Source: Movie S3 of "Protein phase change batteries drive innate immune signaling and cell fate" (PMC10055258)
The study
The authors ask how death fold domain proteins, which can self-assemble, provide signal amplification in innate immunity. They use yeast assays and light-controlled versions of these proteins in human cells.

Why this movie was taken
It is part of testing a light-controlled form of the inflammasome receptor AIM2 in human THP-1 monocytes. The cells express opto-AIM2, the wild-type AIM2 PYD domain fused to the far-red fluorescent protein miRFP670nano and the blue-light-responsive Cry2clust. They receive 10 s of blue light (488 nm laser); where this falls relative to the printed clock is not stated. Left panel (grey): opto-AIM2. Middle panel (magenta): Sytox Orange, a nucleic acid dye that enters cells whose plasma membrane is permeable, chosen because it can be excited without activating Cry2. Right panel: bright field. Same field in all three. 61 frames; printed clock 0 to 30 min, so about 0.5 min apart. Scale bar 10 µm.

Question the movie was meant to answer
After a brief blue light pulse, does the distribution of opto-AIM2 change, and do dye uptake and cell appearance change, in which cells and when?

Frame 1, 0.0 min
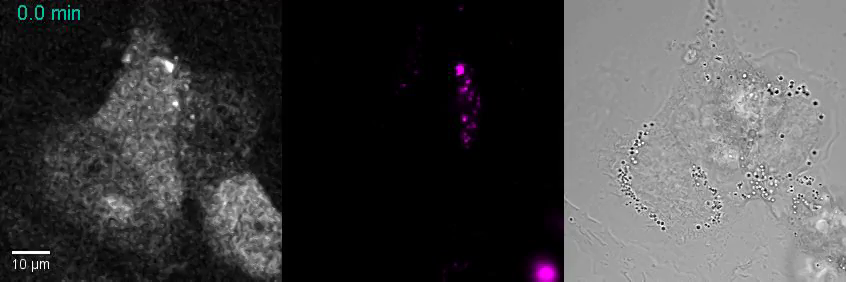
These are human THP-1 monocytic cells carrying a light-switchable inflammasome receptor. In native AIM2, the HIN domain binds cytosolic DNA and brings PYD domains together. Those PYDs template polymerisation of the adaptor ASC, which gathers and activates caspase-1. Caspase-1 then cleaves gasdermin D, whose pores permeabilise the plasma membrane (pyroptosis). In opto-AIM2, Cry2clust takes over the clustering step, so blue light stands in for DNA. The experiment asks whether a brief push toward assembly is enough to carry the pathway through to membrane failure, which Sytox Orange would report by entering and staining nuclei.

At clock zero most opto-AIM2 is still dispersed through the cells, at levels that step sharply from one cell to the next: highest in the lower-corner cell, then the upper central cell, then the lower-left cell it overlaps, and lowest in the right-hand cell (roughly 4:3:2:1). A few bright foci near the top of the upper cell could be small pre-existing assemblies or autofluorescent vesicles. The central cells are flat and spread, with dark granules that are probably lipid droplets or vesicles, and no nucleus there is filled with Sytox, so their membranes appear intact. The punctate Sytox signal along the border of the upper and right-hand cells probably marks dye in endosomes or nucleic acid debris. The intense round body at the lower corner may be a dead cell or its remains, already stained at the start.

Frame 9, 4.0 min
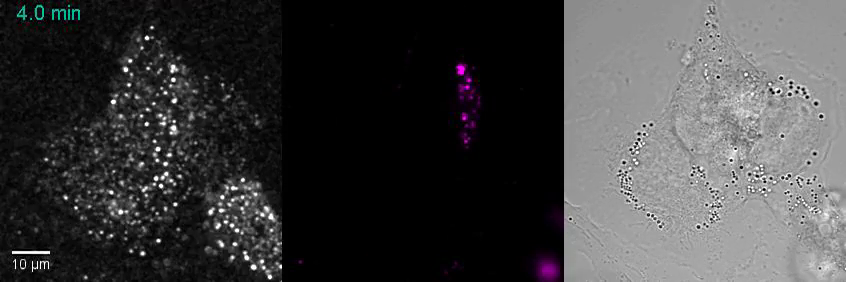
Opto-AIM2 has moved from a dispersed pool into hundreds of discrete clusters, so the light pulse probably fell near clock zero. The strongly expressing lower-corner cell turns granular first, at 0.5 min. By 1 min both central cells are full of puncta, while the low-expressing right-hand cell forms only faint ones. This order fits concentration-dependent assembly, with Cry2clust bringing PYDs together. After that jump the number of bright clusters stays on a plateau and falls only slightly by 4 min. The dispersed signal thins meanwhile and the bright clusters stand out, as expected if they recruit free protein or merge, although bleaching may add to the thinning. Cry2 takes minutes to revert in the dark, so their persistence does not yet show that PYD contacts alone sustain them.

No new nucleus takes up Sytox, so receptor clustering precedes any membrane failure. Yet at about 3–4 min a curved contour, only faint before, sharpens in the upper central cell in bright field. This is probably the edge of its nucleus becoming more pronounced as the cell begins to swell or round, possibly an early downstream response; ASC and caspase-1 are not visible here.

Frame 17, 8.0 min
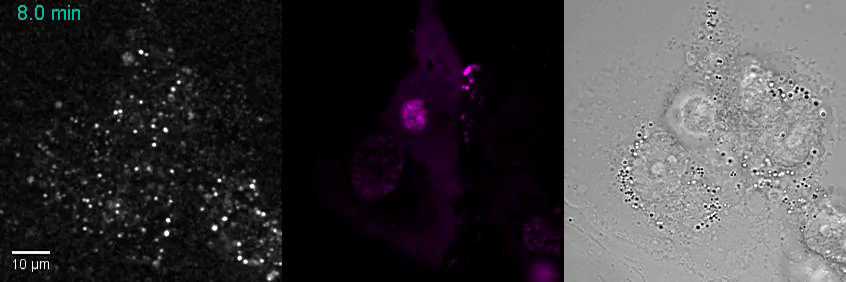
The cells are now losing membrane integrity, as expected if receptor clustering has reached caspase-1 and gasdermin D, although neither is visible here. Sytox begins to trickle into the upper central cell at 5–5.5 min, spreads through its cytoplasm, probably on RNA, and stains its nucleus, which then collapses from about 110 to 50 µm² between 6 and 7 min. In mouse macrophages, too, nuclei round and condense as pyroptotic membranes fail (PMC6294780). The lower-left and lower-corner nuclei follow at 6.5–7 min, and the low-expressing right-hand nucleus is only just detectable by 8 min. The lower-corner cell expressed most yet was not first, so receptor level alone does not set the timing.

Nuclei and nucleoli stand out sharply from about 5.5 min, and a clear ring now surrounds the shrunken upper nucleus. Dye-filled puncta at the right-hand cell's edge fade from about 6.5–7 min, perhaps as endosomes leak or leave focus. Opto-AIM2 signal has fallen by 70–80% in every cell, in the right-hand cell mostly before it admits dye, so leakage cannot explain all of it and bleaching or focus probably contributes; Cry2 reversion would return protein to the dispersed pool rather than remove it. Many bright clusters nevertheless remain.

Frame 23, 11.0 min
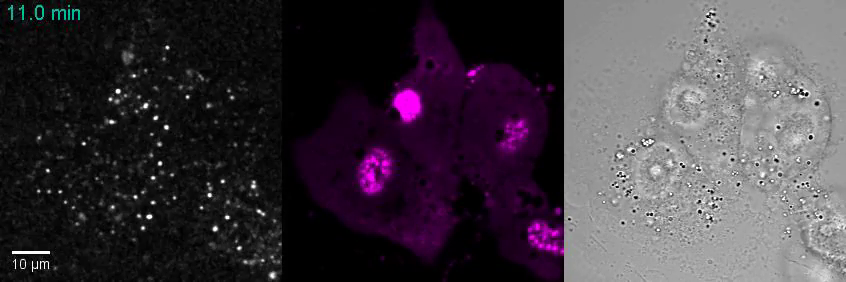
The low-expressing right-hand cell now loses membrane integrity too, so a small receptor pool seems to delay death here rather than prevent it. Its nucleus, barely detectable at 8 min, is faint at 8.5 min and clear by 9 min, with its cytoplasm following, about 3 min after the first cell. That fits a pathway that amplifies a few receptor clusters, though damage spreading from dying neighbours could also contribute. Most of the dye-filled puncta along this cell's edge disappear by 9.5 min as its membrane fails, probably because endosomes leak, or because swelling moves them out of focus.

The upper nucleus saturates by about 10 min, and the lower-left and lower-corner nuclei brighten steadily. Now the other nuclei collapse as the upper one did: the right-hand nucleus shrinks from about 195 µm² at 9 min to 65 µm² at 11 min, and the lower-left from about 175 to 90 µm². The bright-field outlines shrink with the stain, so this is real compaction, without fragmentation. The right-hand cell also gains a smooth, rounded edge, probably from osmotic swelling, as granules scatter from their clusters. Stained cytoplasm still fills the cell outlines, so the cells are permeable but not disintegrated. Many opto-AIM2 clusters persist, though fewer and over little dispersed signal.

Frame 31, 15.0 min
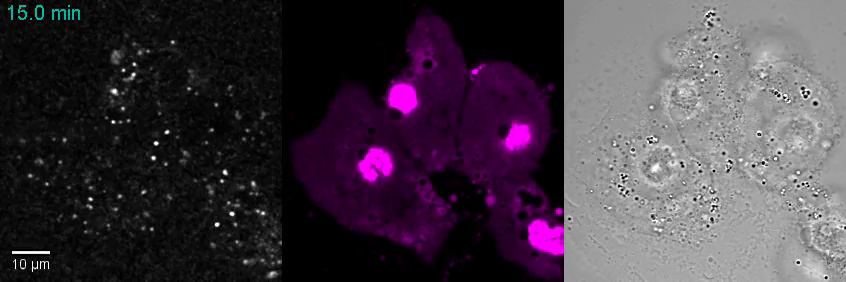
The permeabilised cells finish compacting their nuclei, and dye binding takes over as the main change while the cell bodies stay largely in place. The lower-left nucleus reaches its smallest size, about 70 µm², as a notched mass by 12–12.5 min, and the right-hand nucleus bottoms out near 52 µm² by 13 min, roughly a quarter of its size when dye first showed it. After that neither shrinks further, and both stained areas edge up. Speckles in the right-hand and lower-corner nuclei merge into nearly solid bright masses by 14.5–15 min, which continued dye binding to condensed chromatin would produce, and detector saturation may hide remaining texture. No nucleus breaks apart, which fits pyroptosis better than classical apoptosis but does not prove it.

The cells' shared border opens into a wider dye-free gap, mainly between 11.5 and 13.5 min, with small stained spheres in it that are probably shed vesicles or blebs. This suggests local retraction or loss of adhesion. Pale, smooth bulges near the top of the group lack strong Sytox, so they may be fluid-filled membrane blebs. Opto-AIM2 clusters keep thinning out, though some bright ones remain long after membrane failure.

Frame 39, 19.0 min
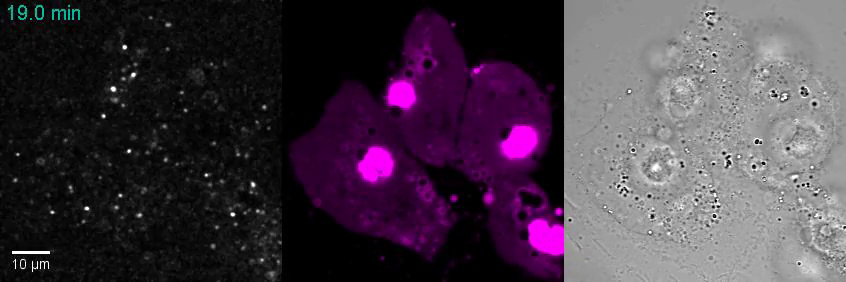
The dying cells are now passive, with dye still equilibrating into the nuclei that became permeable last. The right-hand nucleus grows from a ragged patch of about 57 µm² into a smooth, solid mass of about 87 µm², mostly by 17–18 min, and the lower-left nucleus fills its notch. The upper nucleus, stained first, barely changes in size. Continued Sytox binding, perhaps with chromatin loosening and some spread from detector saturation, explains this partial regrowth after the earlier compaction; the right-hand nucleus remains less than half as large as when dye first outlined it. A round, dye-free vacuole still indents it.

The upper and lower-left cells keep separating, slowly: the dye-free gap extends up their border, while vesicles with stained rims and dark lumens stand out along the lower-left cell's edge, probably swollen vacuoles or blebs. All cells keep their stained cytoplasm and nuclei stay whole, so permeable membranes have not meant disintegration.

The remaining opto-AIM2 clusters are sparser and most change position between frames, which probably reflects diffusion in leaky cytoplasm.

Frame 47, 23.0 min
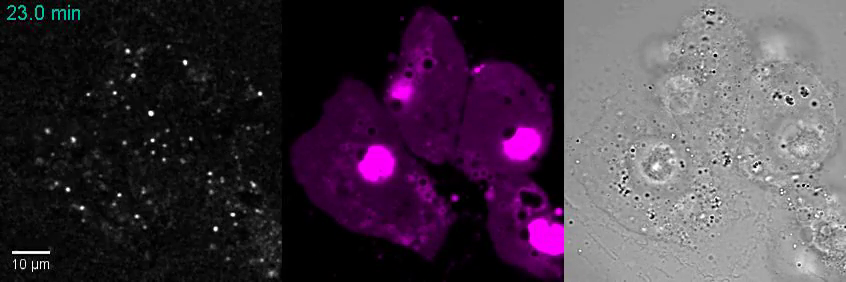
The first cell to become permeable now seems to enter a later stage, in which its nucleus begins to lose detectable DNA staining. The upper nucleus dims slightly from about 19 min and then fades quickly: its stained area shrinks from 21 min, its margin blurs, and by 23 min only about half of its measurable signal is left, around a core still at saturation. The other nuclei stay saturated, which argues against general bleaching or dye loss. The nuclear outline persists in bright field, though paler and less textured, so the nucleus has not simply burst. Chromatin may be decondensing, being digested by nucleases or leaking out. A move out of the focal plane is an equally good explanation: this nucleus has been sliding toward the cell's upper tip, about 3 µm since 12 min, and its edge softens in both views. Saturation may have hidden an earlier decline.

The lower-left and right-hand nuclei round off slightly, and the cell outlines, gap and vacuoles barely change. Sparse opto-AIM2 clusters persist and most keep moving, with little further net loss, so they outlast the membrane barrier by about 15 min or more.

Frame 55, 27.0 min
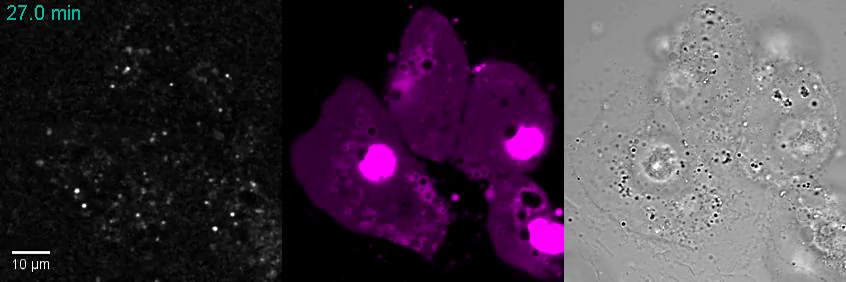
The upper nucleus, the first to be stained, loses most of its detectable nucleic acid signal. Its saturated core is gone by 24.5 min, leaving a diffuse patch that dims until about 26 min and then holds, still nearly three times as bright as the cytoplasm at 27 min. The surrounding cytoplasm does not brighten, so released chromatin is not accumulating there. Digestion into fragments that bind dye poorly or escape through the leaky membrane is one plausible explanation. Lifting or rotation out of the focal plane is another: the patch shifts about 2 µm further toward the cell's tip, its edge stays blurred, and in bright field the nucleolus and granular texture fade, leaving only a soft ring.

The other three nuclei stay saturated and whole, so this step is not synchronous; their saturation could hide an early decline. Cell outlines, gap and vacuoles hold.

Opto-AIM2 clusters become sparser and dimmer again after the plateau at 19–23 min. Most shift between frames, but a bright cluster or two in the lower-corner cell stays put throughout, suggesting that some are anchored to cell remnants.

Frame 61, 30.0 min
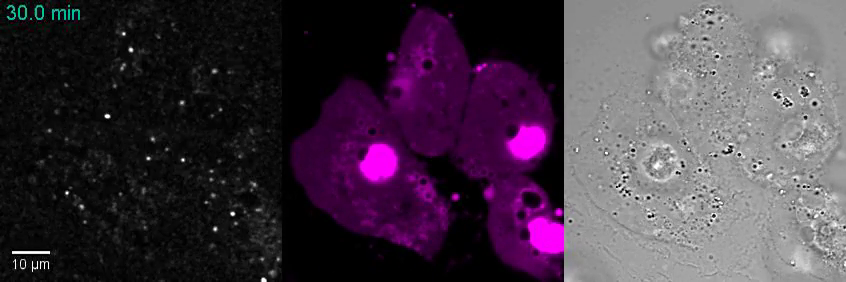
The dead cells have largely settled, and the system ends as permeable remnants that still hold most of their shape. The upper nucleus keeps a dim, blurred patch of Sytox signal, between two and three times the cytoplasmic level, while its outline lingers faintly in bright field; the fast loss has therefore stopped short of completion. The other three nuclei stay saturated and whole, so the loss remains confined to the first cell to become permeable. The dark seam between the upper and right-hand cells perhaps opens slightly.

Opto-AIM2 clusters decline only slowly. Bright ones come and go between frames, probably drifting through the focal plane, and the one in the lower-corner cell still holds its place.

Overall, receptor clustering came first, membrane failure followed about 4–7 min later in every followed cell, nuclear collapse came within a few minutes of dye entry in at least three, and loss of nuclear signal came last in one. That order fits a brief trigger amplified into pyroptosis, but this movie has no unilluminated or caspase-1-deficient control to establish the cause.

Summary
Native AIM2 senses cytosolic DNA and clusters its PYD domains. These template ASC polymers that activate caspase-1, and gasdermin D pores then open the plasma membrane. Here Cry2clust replaces DNA as the clustering trigger. Opto-AIM2 starts mostly dispersed at 0 min, turns granular by 0.5 min in the highest expresser and forms puncta across the cells by 1 min. Bright field shows a sharpened nuclear edge at about 3–4 min and sharply visible nuclei from 5.5 min. Sytox enters the upper cell at 5–5.5 min, the lower-left and lower-corner cells at 6.5–7 min, and the low-expressing right-hand cell at about 8 min. The three nuclei that lie fully in view collapse to less than half their area within minutes of staining (upper 6–7 min, lower-left 8.5–12 min, right-hand 9–13 min), then stain to saturation and partly regrow. Granules scatter and the gap between cells widens (mainly 11.5–13.5 min), while the cell bodies persist. From 21 min the upper nucleus alone loses most of its staining, but a dim patch remains at 30 min. Opto-AIM2 clusters become sparser, but some remain at the end. ASC, caspase-1 and gasdermin D were not imaged.

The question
Yes for the sequence, only partly for its cause. Opto-AIM2 redistributes from dispersed (0 min) to punctate (by 1 min, still evident at 8 min), faintly in the right-hand cell. All four followed cells then become permeable between about 5 and 8 min, shown by staggered nuclear Sytox at 8 min and stained cytoplasm and nuclei in all four at 15 min. Appearance changes begin before dye entry and continue to about 15 min. The pulse time is inferred, not marked. In the companion movie of the F27G mutant, the same light pulse also makes clusters within 0.5 min, but nearly all dissolve by about 20 min and the field shows no Sytox-filled nucleus before about 22 min, when one small body begins to stain. F27G abolishes nucleation of ASC filaments (PMC4646227), so this argues against light damage or clustering alone as the cause, provided imaging was matched. Without caspase-1- or gasdermin D-deficient cells, pyroptosis is not proven. The pre-stained lower-corner body and early puncta are not responses.

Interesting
1. The first permeable nucleus loses about two-thirds of its measurable Sytox signal from 21 min while its neighbours stay saturated. Nucleases may be digesting chromatin, or DNA may be leaking out, but the nucleus also slides about 5 µm and blurs in both views, so leaving the focal plane is an equally good explanation. Test with z-stacks, a labelled histone, a lamin marker and nuclease inhibition.

2. The low expresser dies only about 3 min after the first cell, and the highest expresser was not first. Downstream ASC or gasdermin D levels may set the timing, or dying neighbours may contribute. Confidence is low with four cells. Test by correlating expression with delay in many isolated cells, and by illuminating single cells.

3. Some clusters outlast membrane failure by over 20 min, and one in the lower-corner cell holds its place. Cry2clust clusters are reversible in the dark (PMC5482817), and nearly all F27G clusters are gone by 20 min, so PYD contacts or ASC probably stabilise these after Cry2 reverts; anchoring to cell remnants may also help. The two movies differ in that these cells are dead, so the comparison is not clean. Test with ASC-knockout cells, caspase-1 inhibition, FRAP and ASC co-imaging.

